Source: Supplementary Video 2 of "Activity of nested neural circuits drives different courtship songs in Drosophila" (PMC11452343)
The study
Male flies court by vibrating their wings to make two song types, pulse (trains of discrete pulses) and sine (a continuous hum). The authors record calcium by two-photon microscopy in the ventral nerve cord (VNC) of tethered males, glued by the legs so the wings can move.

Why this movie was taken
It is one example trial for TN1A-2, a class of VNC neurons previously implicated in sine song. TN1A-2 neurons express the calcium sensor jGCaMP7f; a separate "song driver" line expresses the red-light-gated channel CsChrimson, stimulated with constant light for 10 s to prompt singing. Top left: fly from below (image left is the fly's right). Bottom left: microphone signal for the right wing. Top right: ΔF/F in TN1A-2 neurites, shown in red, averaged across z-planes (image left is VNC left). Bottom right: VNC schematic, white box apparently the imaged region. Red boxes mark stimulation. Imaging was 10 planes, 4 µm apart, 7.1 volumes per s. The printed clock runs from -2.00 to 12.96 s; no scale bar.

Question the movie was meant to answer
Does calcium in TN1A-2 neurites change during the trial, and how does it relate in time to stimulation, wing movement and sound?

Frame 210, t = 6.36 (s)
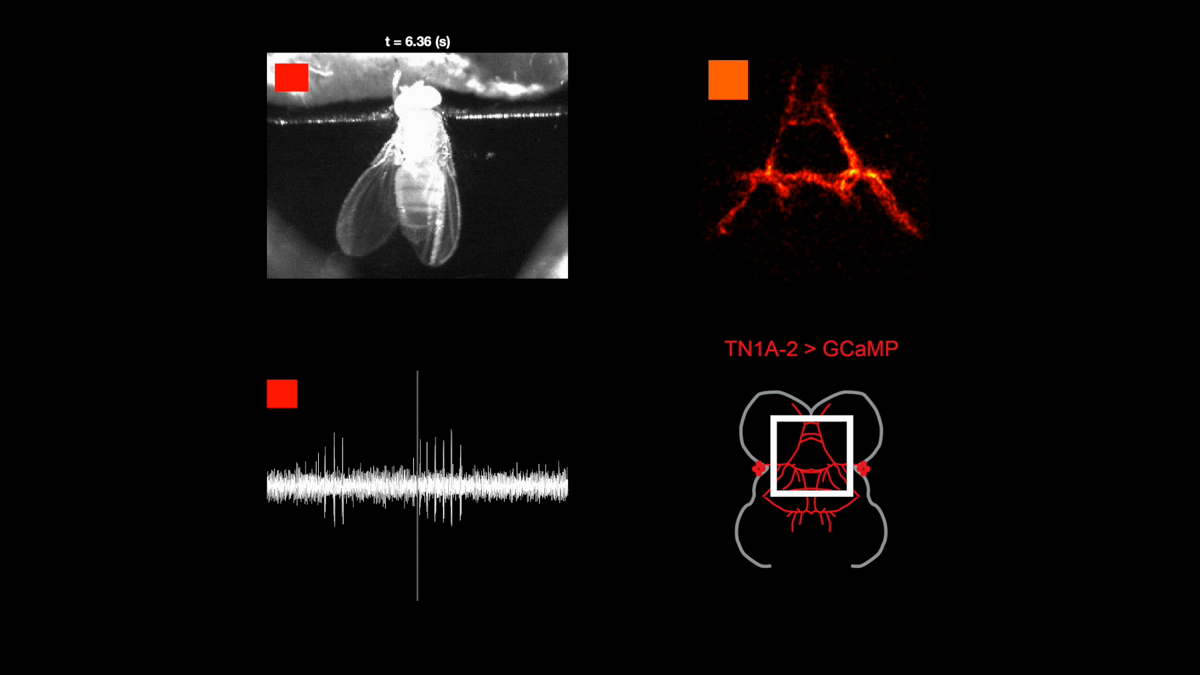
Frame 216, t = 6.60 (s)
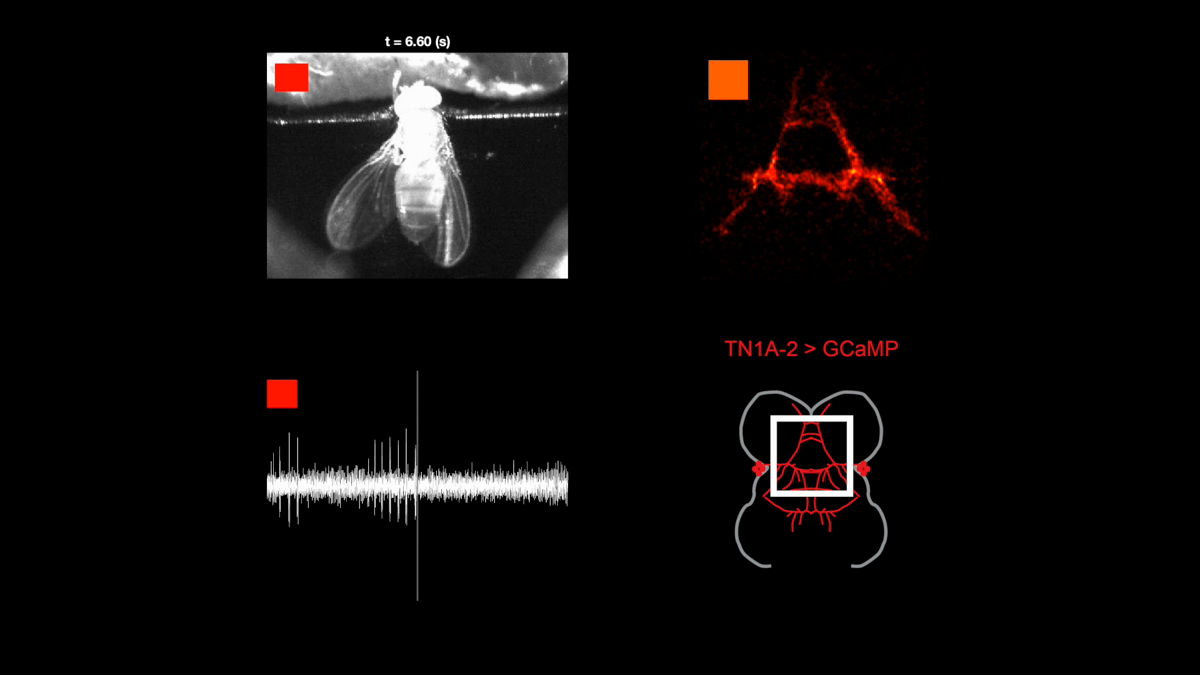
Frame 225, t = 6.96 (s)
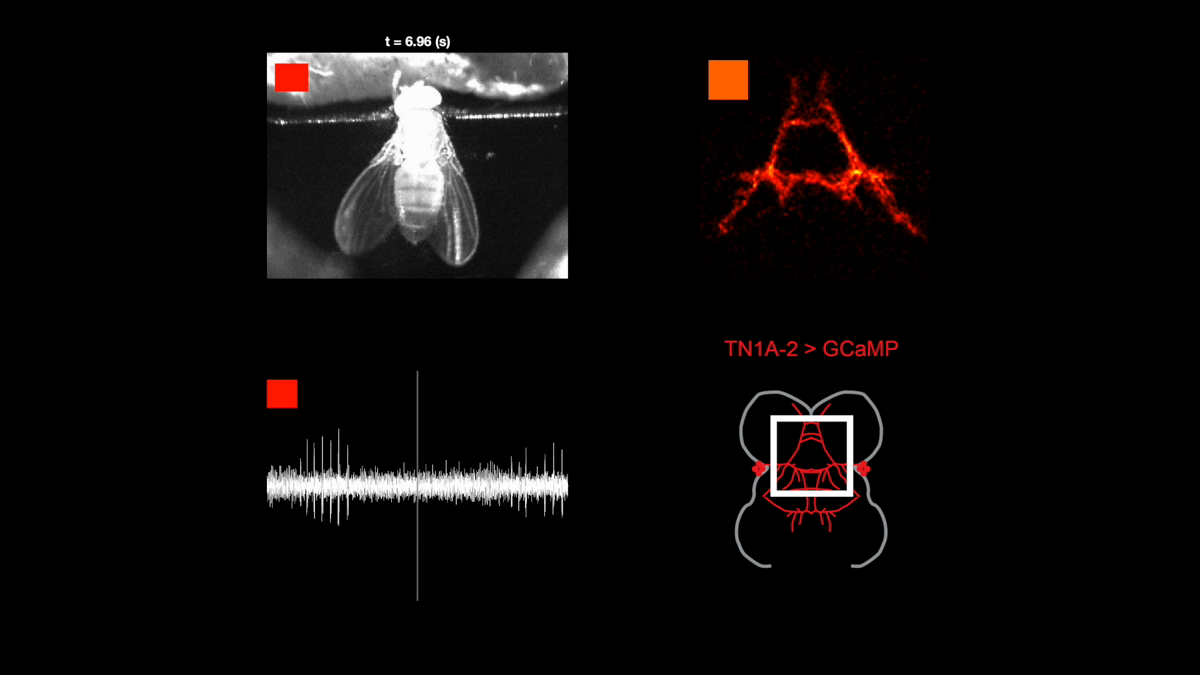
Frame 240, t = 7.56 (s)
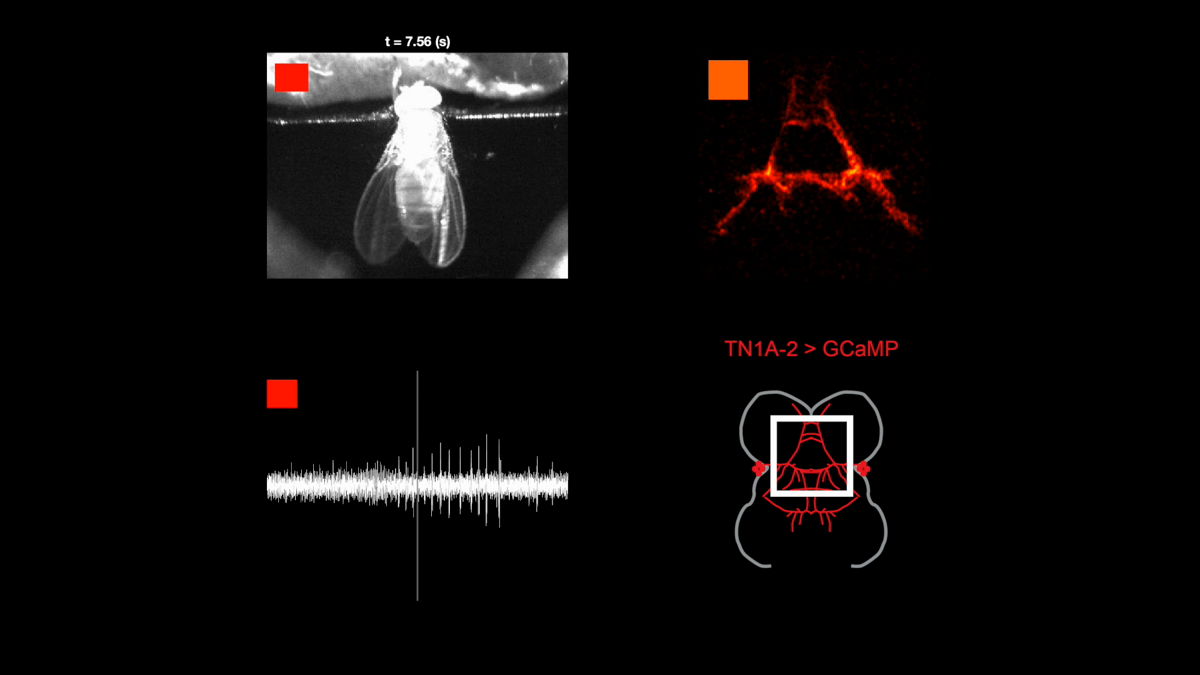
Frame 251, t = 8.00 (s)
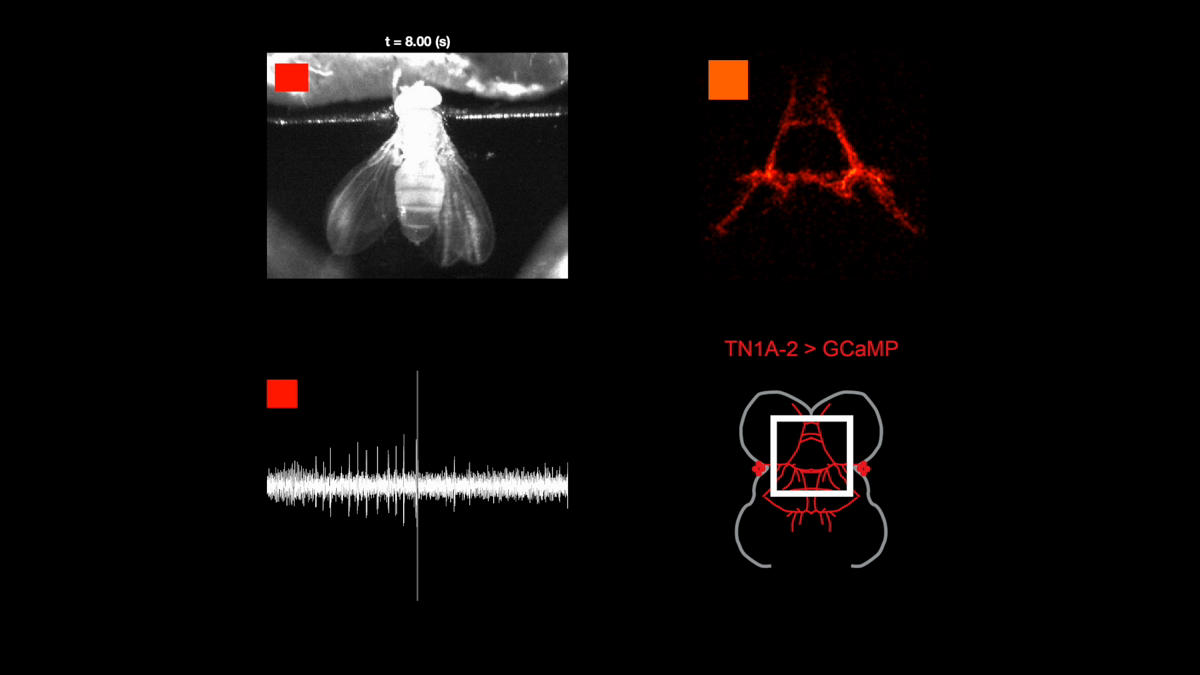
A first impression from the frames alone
Calcium falls at least as fast during pulse trains as after the driver light is removed. From the notes, calcium drops about 20% within about 0.25 s in the 6.4-6.6 s train and about 30% within about 0.7 s near 7.3-8.0 s. After light-off it takes about 0.6 s to lose a quarter and about 1.1 s to halve. This leaves two readings. If post-light decay is mostly passive clearance, the 'partial' pulse dips could mean nearly complete silencing. If clearance is faster, TN1A-2 must keep firing after the light ends. The 'reduced but continuing firing' reading of pulse trains is therefore not established. The percentages rest on a few imaging volumes.

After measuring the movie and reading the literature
Brief song-neuron dips resemble light-off decay
In one trial from one fly, calcium in a set of song neurons fell during two bursts of pulse song about as fast as after the driving light went off, but measured over whole bursts the fall was about half as fast, so the dips alone do not show that the neurons go silent.

TN1A-2 neurons promote sine song when activated. The first reader saw their calcium drop during two pulse trains about as fast as after the driving light went off, and asked whether 'reduced' activity in pulse song could be near silence.

The decisive tests cannot be run here: clearance measured by acute silencing, voltage, and fits over many trials. What can be tested is the rate in this one trial, and it narrows the claim. Over whole trains, 0 of 9 late pulse trains fall as fast as the mean after light-off, 0.62 per s; averaged over pulse volumes, the trains fall at about half that rate (0.32 per s), and 3 of 4 early trains rise. The answer also depends on assuming no lag between song and calcium: with 0.14 s, 7 of 9 late trains rise.

The two dips themselves are real: 20% in 0.28 s and 30% in 0.72 s, against 24% in 0.56 s and 50% in 1.12 s after light-off. They far exceed the 2.3% scatter and do not follow in-plane motion. They match the offset because they run from peak to trough.

Is TN1A-2 silent in pulse song? This trial does not settle it. From 8.5 s to light-off no sine is scored and calcium falls only 7%, but it falls during pulses and recovers in the quiet gaps. That shows drive without sine, not drive during pulses. The stronger evidence for continued activity is the paper's: the mean sine-to-pulse change is about -0.05 across 6 flies, against about -0.15 for dPR1, which the authors call silent in sine (by eye); calcium rises again after about 0.4 s of long pulse bouts; and pulse song driven by pIP10 with virtually no sine raises TN1A-2 calcium.

The reader's other branch, faster clearance with lingering activity after light-off, is plausible: dPR1 decays about twice as fast in Video 1, and directly driven TN1A-2 calcium drops steeply (by eye). If so, matching the offset would not mean silence.

The paper appears to plot this trial in Fig. 1k and does the proposed decay test, but only for dPR1. So the reader is right that no TN1A-2 fit was found, and wrong that continued activity lacks support. Brief near-silence within some trains, as mutual-inhibition models would allow (PMC10600009), stays open at about 15-20%.

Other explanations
1. Near-complete but brief silencing in some late trains, post-light decay being passive: about 20%. For: two dips match the offset; recovery mostly waits for the train to end. Against: 0 of 9 whole trains reach the mean offset rate; small population dip. Silence throughout pulse song generally: below 5%.
2. Clearance is faster than both falls, so some activity lingers after light-off: about 40%; this is compatible with the best explanation and would strengthen it. For: dPR1 with the same sensor decays at tau 0.80 s in Video 1; calcium drops steeply after direct TN1A-2 stimulation ends (Extended Data Fig. 3o, by eye); jGCaMP7f half-decay is 77-126 ms in mouse boutons. Against: different cells and calcium loads; the paper's dPR1 half-decay is 0.99 s, close to 1.1 s here.
3. Noise or motion: about 8% for the 0.28 s dip, about 3% for the 0.72 s dip. In-plane tests negative; axial untested.
4. Choosing peaks and troughs inflates the rate: shown to contribute.
5. Wrong lag between calcium and song: unresolved; at 0.14 s or more the pulse-related fall disappears or reverses.

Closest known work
Nearest: PMC11452343 (source, opened). Same: apparently this trial plotted in Fig. 1k, and the same decay test, applied to dPR1. Different: no TN1A-2 fit. Left as new: only the numbers for TN1A-2 in one trial. PMC10600009 (opened): proposes mutual inhibition with rebound between pulse and sine nodes; a minority of TN1 neurons are anti-correlated with pIP10 stimulation, so true silencing of some TN1 cells is possible; differs in GCaMP6s somata, unidentified subtype, no decay comparison. PMC12045362 (opened): jGCaMP7f half-decay 77 ms after one spike, 126 ms after ten, mouse boutons. PMC10312520 (opened by word search for TN1/TN1A, no match).

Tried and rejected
My first draft used the 8.5-10 s plateau as evidence for activity during pulse song; splitting it into pulse and quiet volumes removed that support. My first draft also said calcium recovers within the longest train; only one volume does before sine is scored. Motion as cause: rejected in-plane. Saturation and repeated frames: none and handled (each volume is held for 3-4 frames). Stimulation light leaking into the signal: no visible step at 0 or 10 s. The circular-shift test of pulse against slope gave r=-0.53, p=0.02 at zero lag, but the state-averaged rates reverse at lags of 0.14 s or more. Song states were read by eye from the Fig. 1k raster and checked against the rebuilt sound trace, so train edges carry tens of milliseconds of error.

